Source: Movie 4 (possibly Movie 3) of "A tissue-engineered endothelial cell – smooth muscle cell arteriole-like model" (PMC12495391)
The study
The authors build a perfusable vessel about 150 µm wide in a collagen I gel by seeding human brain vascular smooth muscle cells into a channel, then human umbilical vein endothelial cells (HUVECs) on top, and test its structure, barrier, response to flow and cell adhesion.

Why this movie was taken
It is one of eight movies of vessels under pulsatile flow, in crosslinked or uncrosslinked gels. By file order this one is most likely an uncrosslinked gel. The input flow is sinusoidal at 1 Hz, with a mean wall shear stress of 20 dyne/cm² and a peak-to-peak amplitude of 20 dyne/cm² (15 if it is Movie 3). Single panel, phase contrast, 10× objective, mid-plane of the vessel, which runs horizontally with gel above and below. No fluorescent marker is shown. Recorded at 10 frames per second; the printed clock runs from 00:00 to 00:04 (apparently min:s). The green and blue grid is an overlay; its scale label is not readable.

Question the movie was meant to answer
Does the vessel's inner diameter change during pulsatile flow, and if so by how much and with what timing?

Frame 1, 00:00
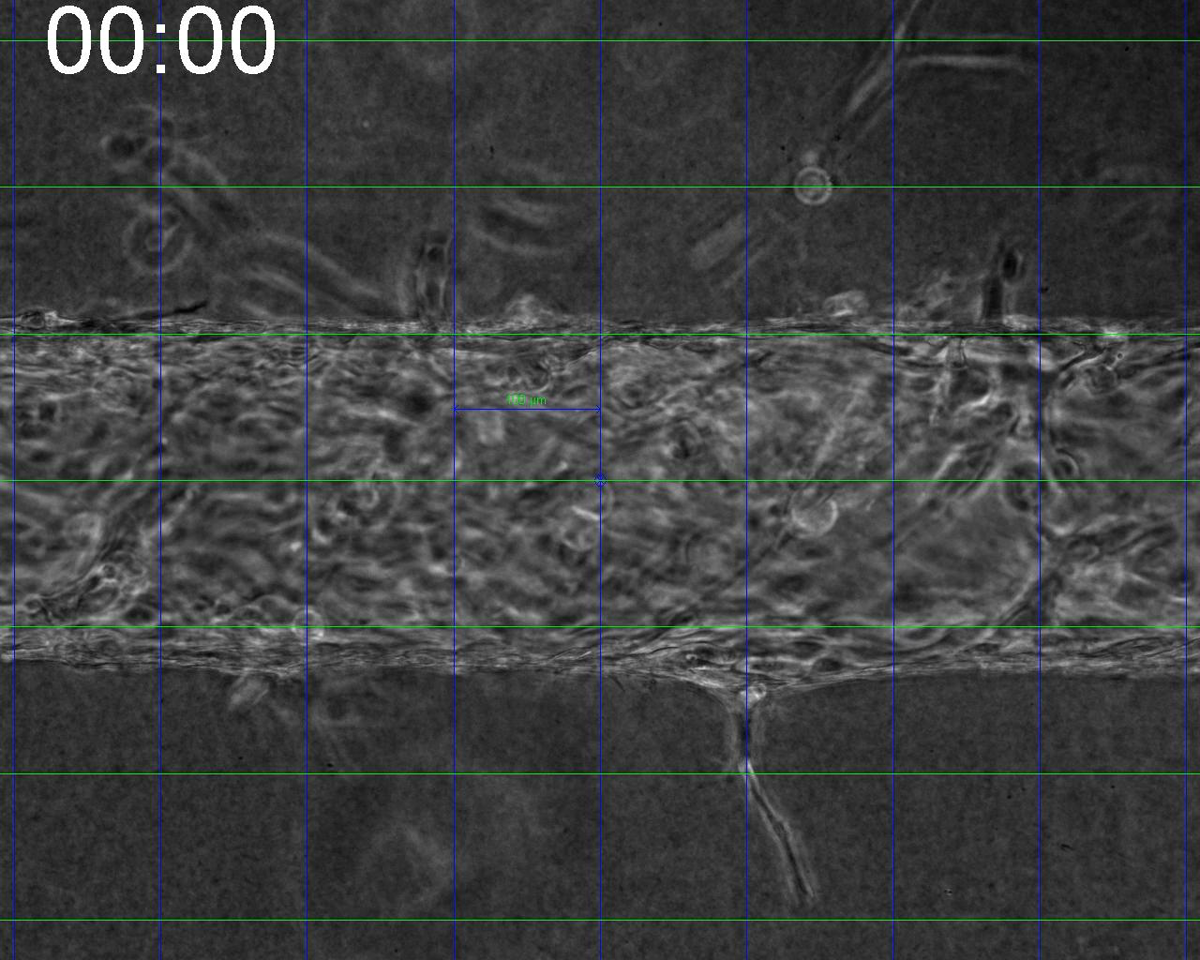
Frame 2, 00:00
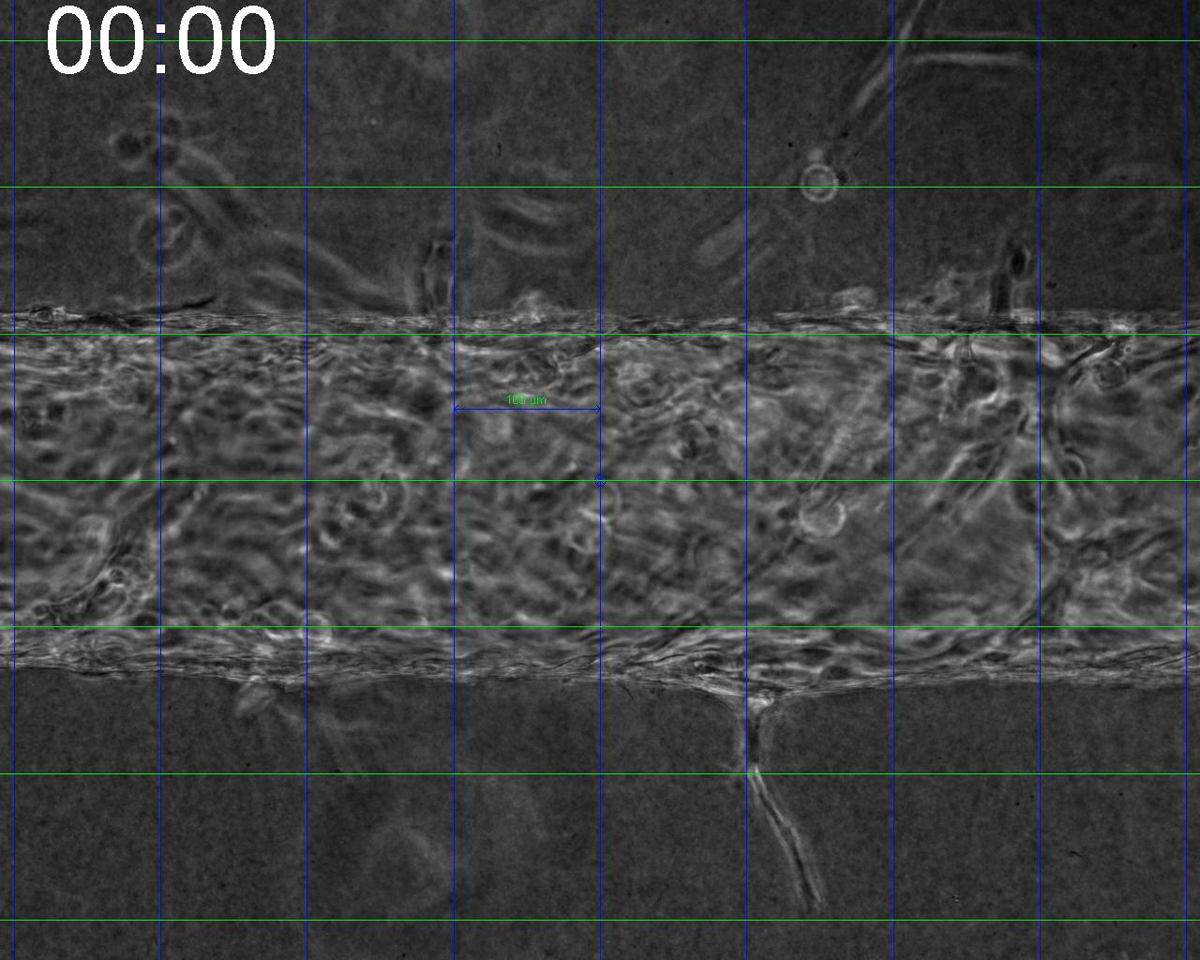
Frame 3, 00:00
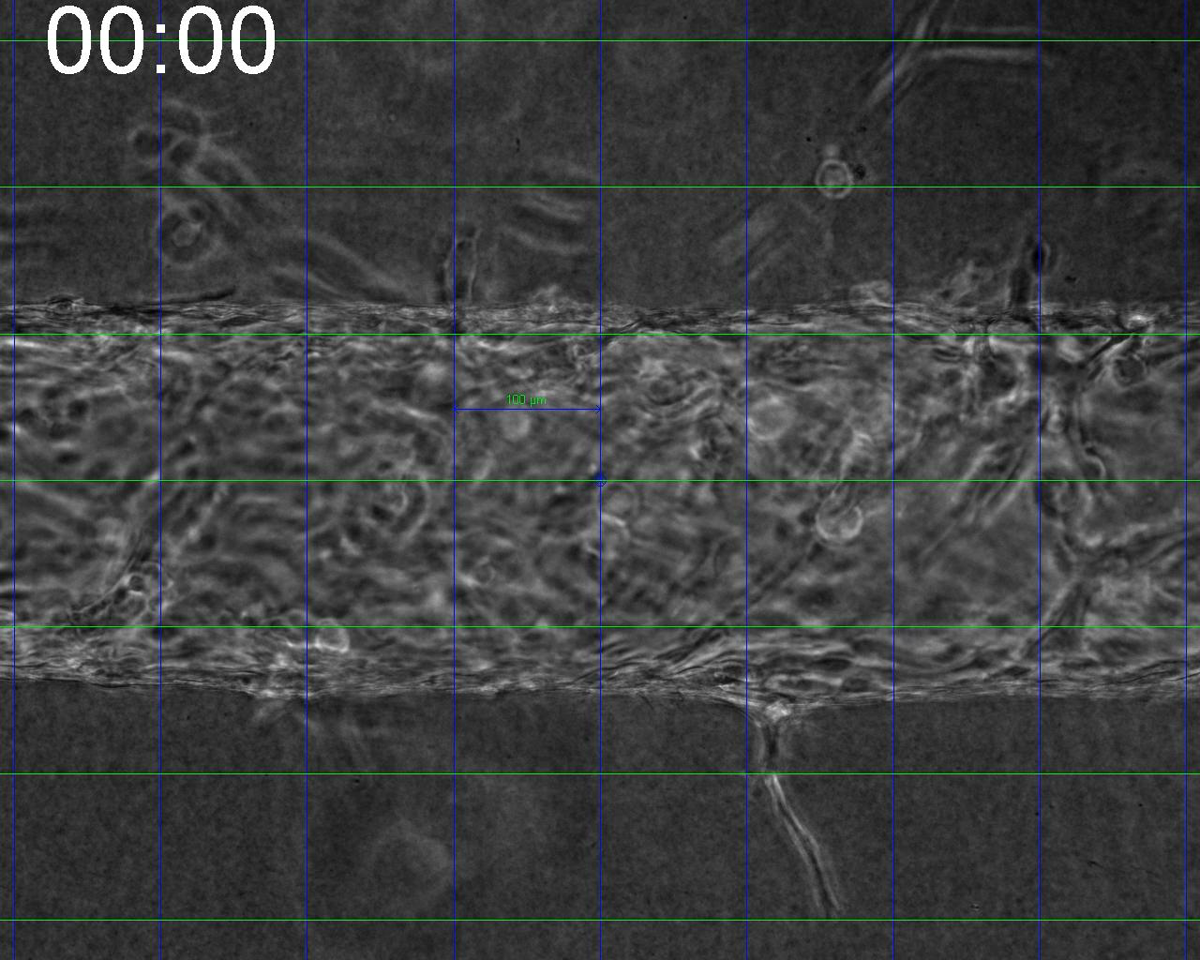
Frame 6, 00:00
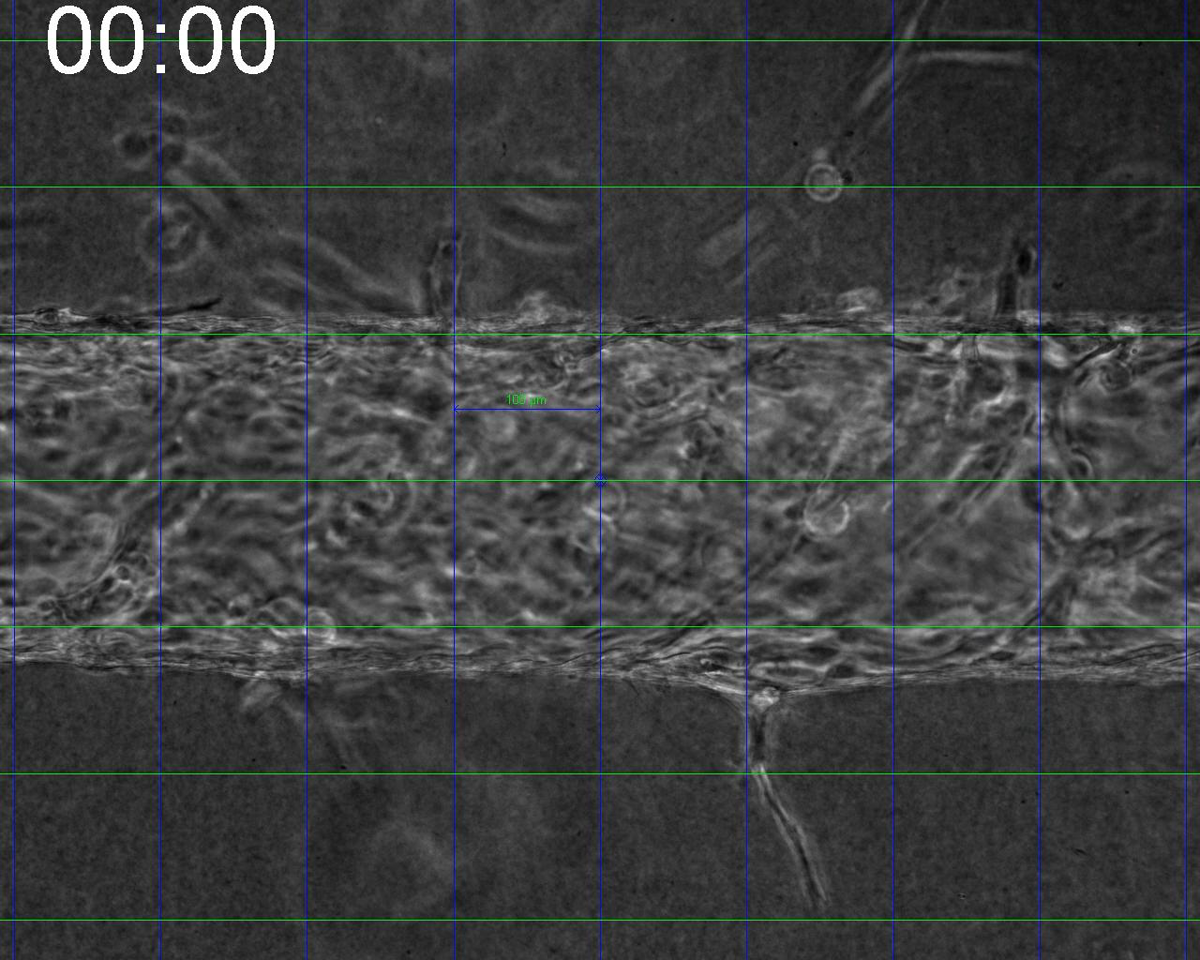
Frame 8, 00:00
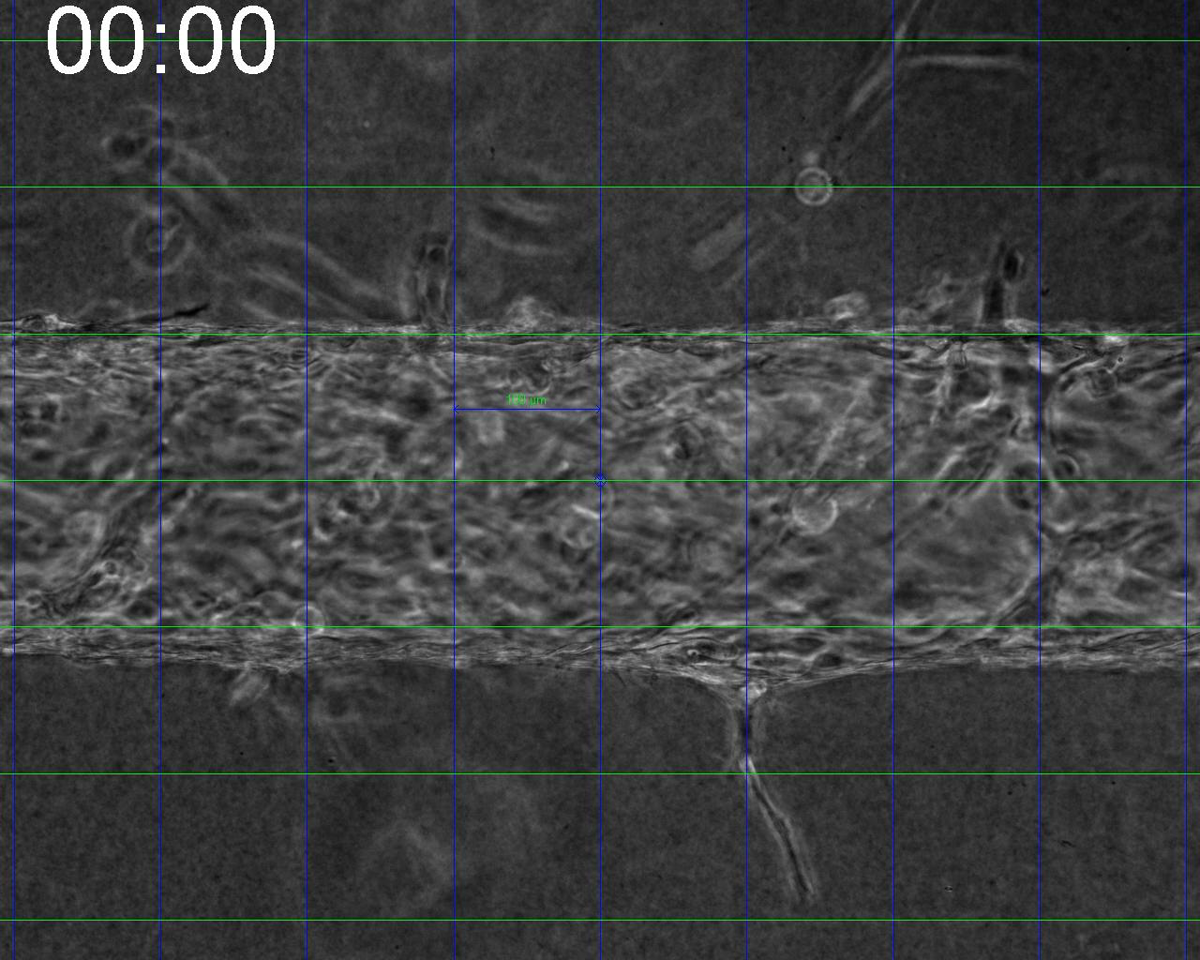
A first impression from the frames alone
The wall opens quickly and closes slowly under a nominally sinusoidal input. Seen: in each full beat, opening takes about 0.35 s and recoil about 0.65 s, and most of the opening falls within one or two frame intervals. The shape repeats over successive beats, so random frame timing is an unlikely cause. Known: a linear elastic tube driven by a sine wave would open and close symmetrically. Inference: either the delivered pressure is distorted, or cells and collagen respond nonlinearly, for example by yielding easily when narrow or by slow fluid return into compressed gel on recoil. The notes found the asymmetry much weaker at the smallest swing in the same vessel, which fits an amplitude-dependent process but could also be a pump limit.

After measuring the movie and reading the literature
Soft vessel opens fast, closes slowly
In one artificial arteriole in soft collagen gel, each one-second pulse at the largest setting opens the vessel in about a third of the cycle and lets it close over the other two thirds, and this lopsidedness grows with pulse size, but the movies cannot tell a distorted pump pulse from the vessel's own mechanics.

What cannot be settled comes first: no pressure or flow trace is shown and no cell-free channel was filmed, so cause is untested. There is one soft and one stiff vessel, each at several settings.

The soft vessel does open fast and close slowly at the largest setting. Its wall-to-wall width changes by about 33 µm each beat, with 35% of the cycle spent widening. All 9 of 9 trough-to-trough beats open in fewer frames than they close. An edge detector, six positions and both walls agree; a jittered sine sampled alike would give 47-53%.

At smaller drives the same vessel is more symmetric. Fewer frames up than down: 9 of 9 beats in s003, 8 of 9 in s002, 1 of 9 in s001. Rise fraction runs 0.49, 0.42, 0.37, 0.35 with rising swing, and the second harmonic 6% to 26%. Opening speed triples; closing speed less than doubles but keeps rising, so closing falls behind without a demonstrated ceiling. In the stiff vessel, moving about 1 µm, only 4 of 9 and 6 of 9 beats show the pattern. One of its two rise fractions lies within the sine null, though both second harmonics (13-14%) exceed it.

These facts trim the explanations. Easy yielding when narrow, as a purely static property under a sine drive, fails: without memory, opening and closing take equal times. One fixed pump distortion on a linear tube fails too, because size and phase of the distortion differ between settings and gels. A drive whose shape depends on amplitude or load remains (about 50%), as does slow recoil or drainage of wall, gel and lumen (about 40%). Residual distortion in the nearly rigid vessel leans towards the drive. A simple drainage model gives only a quarter of the distortion at the largest swing and the wrong phase, but poroelastic recoil was not modelled. The stiff vessel is an imperfect control because flow was set from each vessel's diameter. Beat-locked muscle contraction is very unlikely.

Fig. 4 already plots this waveform for the soft gel, with the sawtooth visible at larger drives; the stiff panels are too noisy to show one. The text analyses only dilation size. Literature searches found no match, in titles and abstracts only. The finding is real, already printed as data and unremarked. Its use is a caution: in this vessel opening and closing speeds, and not only strain, changed with amplitude, and a measured inlet pressure trace in step with diameter would test the cause.

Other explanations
1. Amplitude-dependent mechanics of the soft vessel dominate (about 40%): viscoelastic or poroelastic recoil, or slower drainage when narrow. For: grows with swing; stronger in the soft gel at the same nominal setting. A lumped compliant tube with the paper's 0.8 kPa modulus and assumed viscosity has a drainage time near 0.2 s and opens faster than it closes. Against: it gives H2 0.071, rise 0.471, H2 phase 2.46 rad at a 16.6% swing, against 0.265, 0.352 and 1.23 measured; only the smallest swing is roughly fitted (model H2 0.035, rise 0.486, phase 2.47; measured 0.060, 0.489, 2.21). Extra downstream resistance or a viscous wall made the model more symmetric, not less. Poroelastic and nonlinear viscoelastic recoil were not modelled, and no cell-free soft channel is among the movies.

2. Static elastic nonlinearity, such as yielding easily when narrow (under 3% as sole cause under a sine drive): a memoryless monotone response keeps equal rise and fall times; simulated maps gave 0.500-0.512, measured 0.352.

3. Smooth-muscle contraction locked to each beat (under 3%): established knowledge puts it on seconds or longer; no functional contractility assay was done. Not directly tested.

4. Sampling, timing, focus or tracking artefact (under 2%): two methods agree, 9 of 9 beats agree, sine nulls fail.

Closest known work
Nearest opened: PMC12495391, the source itself, which plots this waveform without comment. Left as new: only the measurement (rise fraction, harmonics, opening and closing speeds against amplitude) and the exclusion of a static explanation.
PMC12412620 (opened by keyword passages): tunable hydrogel channels dilating under pulsatile flow. Same: soft perfused channel, stiffness-limited dilation. Differs: no asymmetry or hysteresis of the diameter waveform in the passages returned.
PMC8019357 (opened by keyword passages): 200 µm endothelial vessel in fibrin stretched by deflecting a membrane. Differs: external stretch; strain from static and stretched images.
PMC13635047 (opening seen in search only): nonlinear Windkessel with pressure-dependent compliance, whole-body model.
PMC9114050 (opening seen only): simulator for accurate pressure waveforms in perfused vessels.
Seven searches surfaced no report of amplitude-dependent open/close asymmetry in a gel-embedded microvessel; title and abstract search only.

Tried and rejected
First tracking run returned nothing; rewritten with FFT correlation. OpenCV unavailable. Sine nulls with jitter and static nonlinear maps rejected. Lumped compliant tube under flow and pressure sources, with downstream resistance and viscous wall, too weak and wrong in phase. My earlier wording of a closing rate limit was dropped: closing speed still rises at every step. Axial gel motion as a pressure proxy: it lags width by 0.03-0.05 cycle in soft and about 0.2 in stiff gel, so it is not a clean stand-in. Lowest block (y785-910) unreliable in main and s003 (residual 2.7-3.3 µm), not used.
Measurements that disagree: s001 is not perfectly symmetric (H2 0.060 by tracking, 0.112 by edge; peak speed ratio 1.25; 8 of 9 beats open faster), although its rise time is within the null; its half-movie rise estimates scatter, 0.450 and 0.497. Edge H2 for s008 is 0.105 against 0.133 tracked.

